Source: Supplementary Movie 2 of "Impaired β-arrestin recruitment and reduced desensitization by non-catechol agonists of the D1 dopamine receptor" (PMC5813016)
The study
The authors search for new drug-like compounds that activate the D1 dopamine receptor, a G protein-coupled receptor, and compare them with known agonists in signalling, receptor desensitization and behaviour. β-arrestin is a cytoplasmic protein that can couple to activated receptors.

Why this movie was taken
It is one of a set of live recordings, each with a different treatment (vehicle, dopamine or another agonist). Here the treatment is dopamine, the natural agonist; the movie description gives 10 µM, while the main text gives 1 µM for the related figure. The cells are human U2OS cells stably expressing human D1 receptor and β-arrestin2-GFP (green). TIRF microscopy shows only fluorescence at or very near the plasma membrane against the glass. Single panel. The description says filming covers before and 10 min after addition, but the printed clock runs from 00:00 to 03:58 (apparently min:s); the moment of addition is not marked. No scale bar.

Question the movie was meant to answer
Does the amount or distribution of β-arrestin-GFP at the plasma membrane change when dopamine is added, and if so when and where?

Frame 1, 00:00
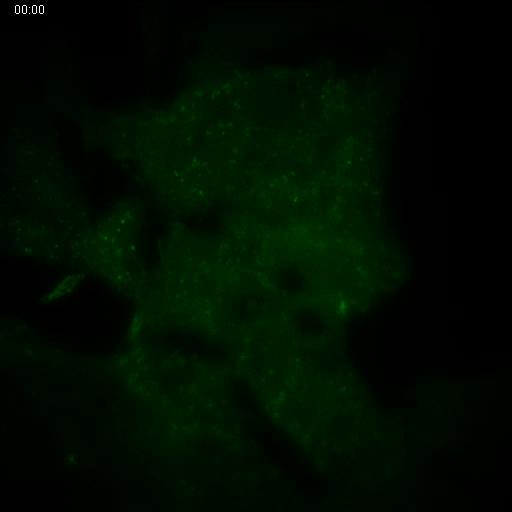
These U2OS cells carry the human D1 receptor in their plasma membrane and β-arrestin2-GFP in their cytoplasm. In this receptor family, an agonist-bound receptor first signals through its G protein (Gs for D1, raising cAMP). Kinases then phosphorylate its intracellular segments, and β-arrestin binds there, blocking further G-protein coupling and linking the receptor to clathrin and AP2 for endocytosis. Because TIRF excites only a thin layer above the glass, arrestin that moves from the cytosol onto the lower membrane should brighten there, and clustering with receptors in clathrin-coated pits should give discrete spots. The experiment asks whether dopamine drives that move.

At this moment most arrestin near the membrane appears unengaged: a large spread cell and its neighbours show a dim, fairly even haze, as expected of freely diffusing cytosolic protein. Sparse, weak puncta are scattered over the footprint, with a few brighter patches at cell margins. The puncta could be arrestin in existing pits, through low basal receptor activity or direct binding to the coat, or vesicles close to the membrane; GFP alone cannot say. The dark gaps within the footprint are probably places where the membrane lifts off the glass. Nothing marks an addition yet, so this is probably the resting baseline.

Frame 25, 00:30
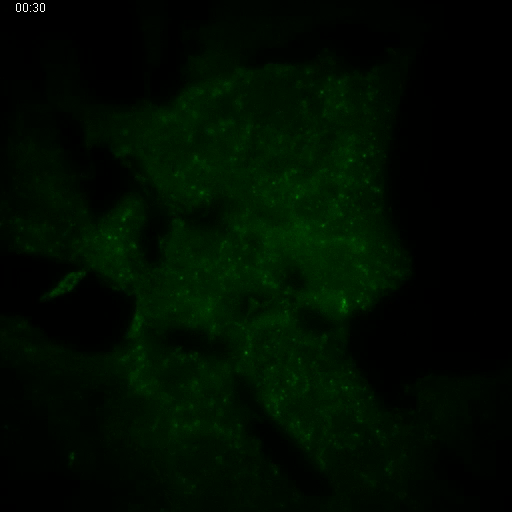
Arrestin near the membrane stays mostly unengaged over this half minute, with no wave of recruitment. The diffuse haze of cytosolic β-arrestin2-GFP dims by only about 4% in the first ten seconds and is then flat. More puncta are resolved in the middle and lower parts of the large cell, but half or more of that gain comes within the first five seconds and it is complete by about 00:15. Spots in the left neighbour sharpen at first too, then soften while the lower part is still gaining, so a change in focus and tilt explains this better than new binding, and nothing yet marks an addition.

Many of the brighter puncta hold their positions from one moment to the next. That favours arrestin on anchored structures, probably clathrin-coated pits, over freely moving vesicles, although docked vesicles would also stay put. Single arrestin molecules could still be exchanging within them. The cell margins and membrane gaps barely change, so the footprint itself is stable, and a later rise in puncta could be compared against it.

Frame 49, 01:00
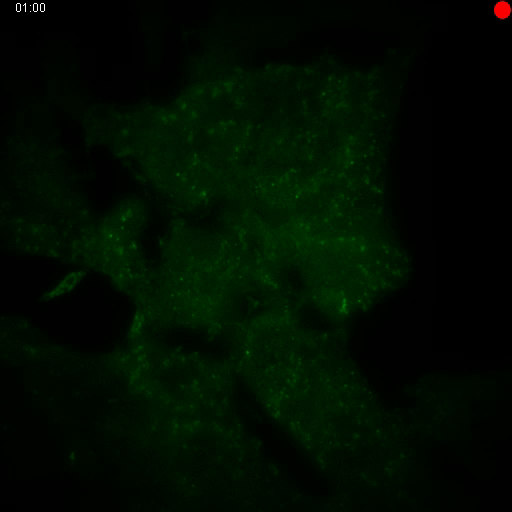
Arrestin at the lower membrane stays essentially in its resting state, with at most a slight gain in the last seconds. The puncta soften across the large cell and its neighbours to a low at about 00:46, then sharpen abruptly by about 00:52. Because cells lose and regain contrast together while the haze stays within 1–2%, a brief focus shift explains this better than arrestin leaving and rebinding. By 01:00 the brighter sites, mainly in the large cell's upper half and in the left neighbour, stand about a fifth above their earlier level, whereas those in the centre and lower part do not exceed it. Better focus probably accounts for much of this, although the first arrestin binding could already be included.

Several bright puncta keep their places for the full 30 seconds, further supporting anchored sites such as coated pits, though docked vesicles remain possible.

A round marker appears at 01:00. The vehicle and other agonist recordings carry the same marker at the same moment, so it almost certainly signals addition, here of dopamine, and the first minute is the baseline.

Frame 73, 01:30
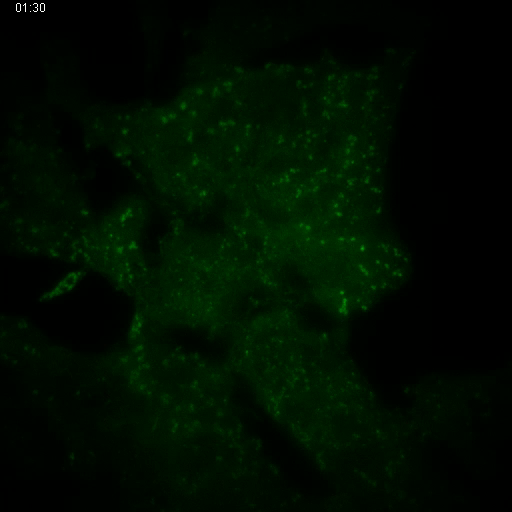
Β-arrestin2 is now gathering at the lower membrane, the first clear dopamine response. Bright sites strengthen steadily from about the time of the marker: they stand roughly half again above baseline by 01:10 and about twice baseline by 01:30, in the large cell and its left neighbour. They gain most in the large cell's upper half and right-hand lobe, while its centre keeps mostly finer, weaker spots. Total signal near the membrane rises by almost a tenth, while the haze between spots rises only about 4%, so most of the gain is clustered arrestin. The climb is steady instead of reversing, so focus drift is a poor explanation; in the vehicle recording no such rise follows the same marker.

Many spots brighten where weaker ones already stood, suggesting that arrestin loads anchored sites, probably existing coated pits. Dopamine-bound D1 is probably being phosphorylated and capturing arrestin; for another receptor, arrestin-promoted clustering into pre-existing coated pits has been filmed directly (PMC3470869). Receptor and clathrin are unlabelled here, so this is inferred.

The marker persists through 01:20 and a refocus comes just before it, so the lag can only be put at about 10 seconds or less. Internalization is not shown.

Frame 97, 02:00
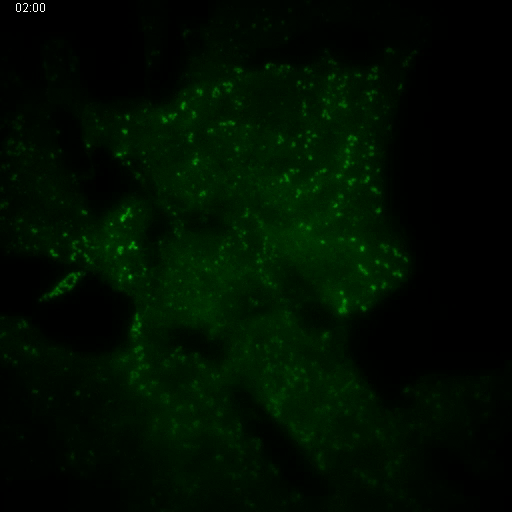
Β-arrestin2 continues to concentrate at sites it already occupied, so recruitment is deepening more than spreading to new sites. The bright clusters in the large cell's upper half and right-hand lobe, and in the left neighbour, gain about 40% over this half minute, to about three times their baseline, and are still climbing at 02:00. The number of distinct spots hardly changes. The haze between them rises by a further few per cent instead of emptying, so nearby arrestin is apparently replaced from the deeper cytosol as fast as clusters take it up, though blur around bright spots may add to the haze.

Focus shapes the detail: puncta above blur at about 01:40 and snap back at about 01:46, while those in the large cell's lower part soften, as a slight tilt would produce. The abrupt crispness then is optical, but the underlying rise runs steadily through it.

Most bright clusters hold their positions for the full 30 seconds, as expected if arrestin–receptor complexes are held in long-lived coated pits or clathrin patches. There is no clear wave of spots vanishing, so internalization is still not shown.

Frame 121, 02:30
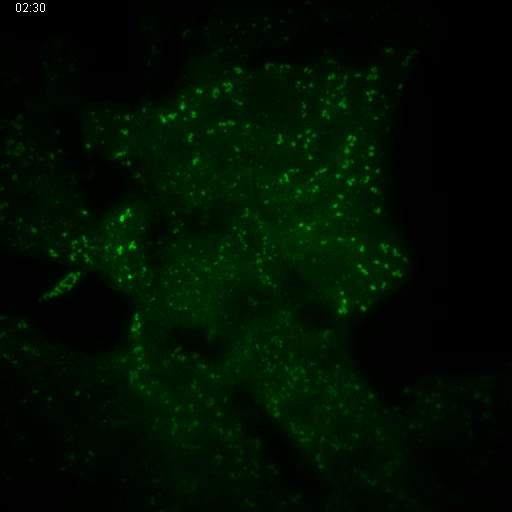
Β-arrestin2 recruitment continues at both kinds of site. The large clusters in the upper half, right-hand lobe and left neighbour brighten by about a further 30%, almost every one of them gaining, and reach about four times baseline without levelling off. So capture by dopamine-activated D1 still outpaces release there.

Arrestin is now also becoming more evident at small sites in the large cell's centre, where the earlier response was weak. Fine puncta stand out gradually from about 02:10, some lined up in curved chains, and more sites are distinct across the field by 02:30. The haze dims by only 1–2%, so the diffuse pool near the membrane is barely drawn down. Puncta in the cell's lower part, which softened in the last interval, sharpen again too, so recovering focus probably accounts for some of the gain at fine spots; it does not explain the clusters above, which were already sharp.

The clusters keep their places. A few weaker spots fade, including one in the upper centre, while others appear nearby. That could be pit turnover or arrestin unbinding; without a clathrin or receptor label, it does not establish internalization.

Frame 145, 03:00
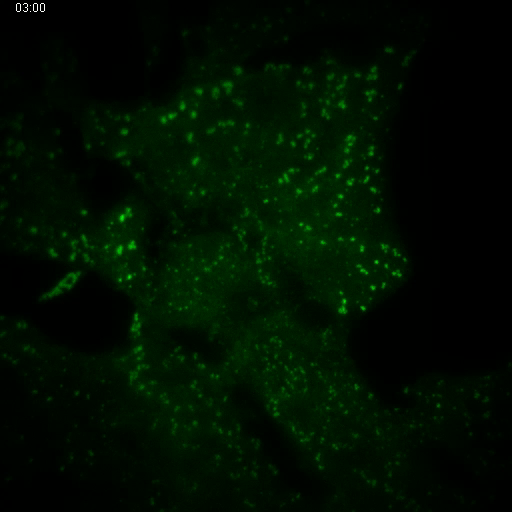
Β-arrestin2 binding at the membrane keeps rising for most of this half minute and levels off only at about 02:55, almost two minutes after dopamine was added. The large clusters gain about another 20%, with roughly nine in ten brighter, and reach nearly five times baseline. Capture by activated D1 therefore comes into rough balance with release only at the end of the interval. Puncta in the upper left soften and seem to swell while those in the lower part and lower-right neighbour become crisper, so a slight focal tilt contributes: it hides part of the gain above and exaggerates it below. Fine spots fading in the upper centre could be affected too, and do not establish endocytosis.

The persistence of the clusters is also informative. Many are small groups of spots, a few of them ring-like, that remain recognizable for over a minute. In other work, U2OS cells form abundant flat clathrin lattices, defined by lifetimes beyond two minutes and sharing sites with integrin adhesions, alongside shorter-lived pits (PMC10225744). Arrestin–receptor complexes may be collecting on such lattices, or at groups of neighbouring pits, while the finer spots mark individual pits; a clathrin label would be needed to tell.

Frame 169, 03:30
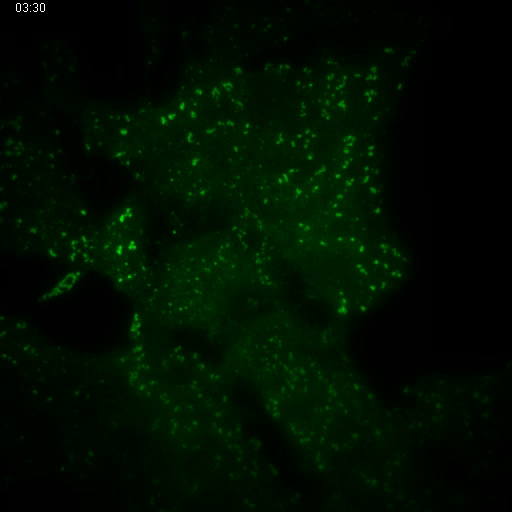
Β-arrestin2 remains held at the lower membrane, so the plateau continues roughly two and a half minutes after dopamine was added. The large clusters in the upper half, right-hand lobe and left neighbour keep their positions and much of their internal pattern, with no further net gain. The upper-left clusters that had swollen become compact again abruptly at about 03:04, while puncta in the lower part and lower-right neighbour soften and dim, and the same kind of step recurs near 03:25. These reversals support the earlier focal-tilt explanation and argue against a regional loss of arrestin through unbinding or endocytosis.

Small sites show some possible local change. One punctum in the dim zone just above the cell centre becomes compact and distinct and strengthens to 03:30, while nearby faint spots weaken. It lies at or beside a site that already held arrestin, so it is more likely an existing site being resolved and loaded than a new pit or an arriving vesicle. The dim zone around it also darkens slightly, so membrane lifting from the glass may weaken its neighbours. Against the persistence of the large clusters, such changes do not establish receptor internalization.

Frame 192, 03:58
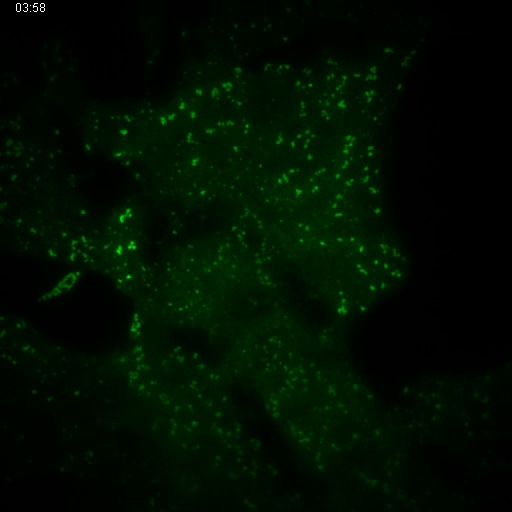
Β-arrestin2 stays on the lower membrane to the end of the recording, almost three minutes after dopamine was added. The large clusters in the upper half, right-hand lobe and left neighbour keep their positions and arrangement, dimming by only a few per cent, as expected if arrestin still exchanges at D1-rich coated sites without net gain.

Small sites are less steady. The punctum just above the cell centre strengthens further to about 03:40 and then weakens slightly, and a pair toward the right-hand lobe dims to about half. Arrestin unbinding or pits pinching off could do this to the pair, but fine central spots soften generally with a last focus shift at about 03:55, so focus or bleaching may contribute.

Overall, dopamine brings arrestin both to and into clusters at the membrane: the rise is clear within about 10 seconds of the marker, builds over almost two minutes, mainly at sites already occupied, then plateaus. Total signal near the membrane climbs by about a fifth at its peak. In the matched vehicle recording the total varies by only 2–3% and puncta do not strengthen, which supports dopamine as the cause. The movie shows recruitment and clustering, but not receptor internalization.

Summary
Dopamine-bound D1 normally signals through Gs, then is phosphorylated and captures β-arrestin, which stops G-protein coupling and links the receptor to clathrin-coated pits. Here, β-arrestin2-GFP begins as a dim, even haze with sparse, weak puncta (00:00). It stays largely so through 01:00 apart from focus changes, when a round marker signals addition. Puncta brighten clearly within about 10 seconds and climb steadily: bright clusters reach about twice baseline by 01:30, three times by 02:00 and four times by 02:30, especially in the large cell's upper half and right-hand lobe and in the left neighbour. Many form where weaker spots already stood, suggesting that arrestin loads existing sites, probably coated pits. Fine central puncta become clearer by 02:30. Recruitment plateaus at about 02:55, near five times baseline, and the large clusters keep their positions to 03:58, while some small sites change. The haze between spots rises by up to about 8% and then falls back part of the way, without dropping below baseline, so the diffuse pool near the membrane is not visibly emptied. Receptor and clathrin are unlabelled, so their involvement is inferred.

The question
Yes. β-arrestin2 both increases and redistributes into clusters at the lower membrane after dopamine is added. The baseline frames (00:00–01:00) show mostly haze and weak puncta; brightening is clear by 01:10, is strong at 02:00, continues to about 02:55 and persists at 03:58. Total signal near the membrane rises by about a fifth at its peak. The change occurs across several cells, mainly at pre-existing sites, and is strongest in outer regions of the large cell. In the vehicle recording, the total stays within 2–3% and puncta do not strengthen after the same marker, so addition itself is a poor explanation. Limits remain: focus shifts blur the exact size of the gain and the lag, one recording per treatment was compared, and receptor internalization and the later minutes described in the text are not shown.

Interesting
1. Arrestin occupies two kinds of site: large, grouped and sometimes ring-like clusters that last over two minutes, and finer, less steady puncta in the centre. These could be flat clathrin lattices, which U2OS cells form abundantly (PMC10225744), or pit groups versus individual pits. I am confident of the difference in appearance, moderately so of its meaning. Dual-colour TIRF with clathrin and an adhesion marker would test it.

2. About three quarters of the brightest responding sites, but only about two fifths of the weaker ones, carry detectable arrestin before the marker; about a tenth would by chance. The receptor may have some basal activity, or arrestin may bind the coat directly. The overlap is clear, the cause uncertain. A D1 inverse agonist, cells lacking D1, or arrestin mutants unable to bind clathrin or AP2 would help separate these.

3. The large clusters persist at a plateau rather than visibly leaving the membrane. Arrestin could be exchanging there, or stably held with receptors whose uptake is slow. Persistence is clear; exchange is a guess. Photobleaching recovery, dopamine washout, and a pH-sensitive surface tag on D1 would distinguish them.

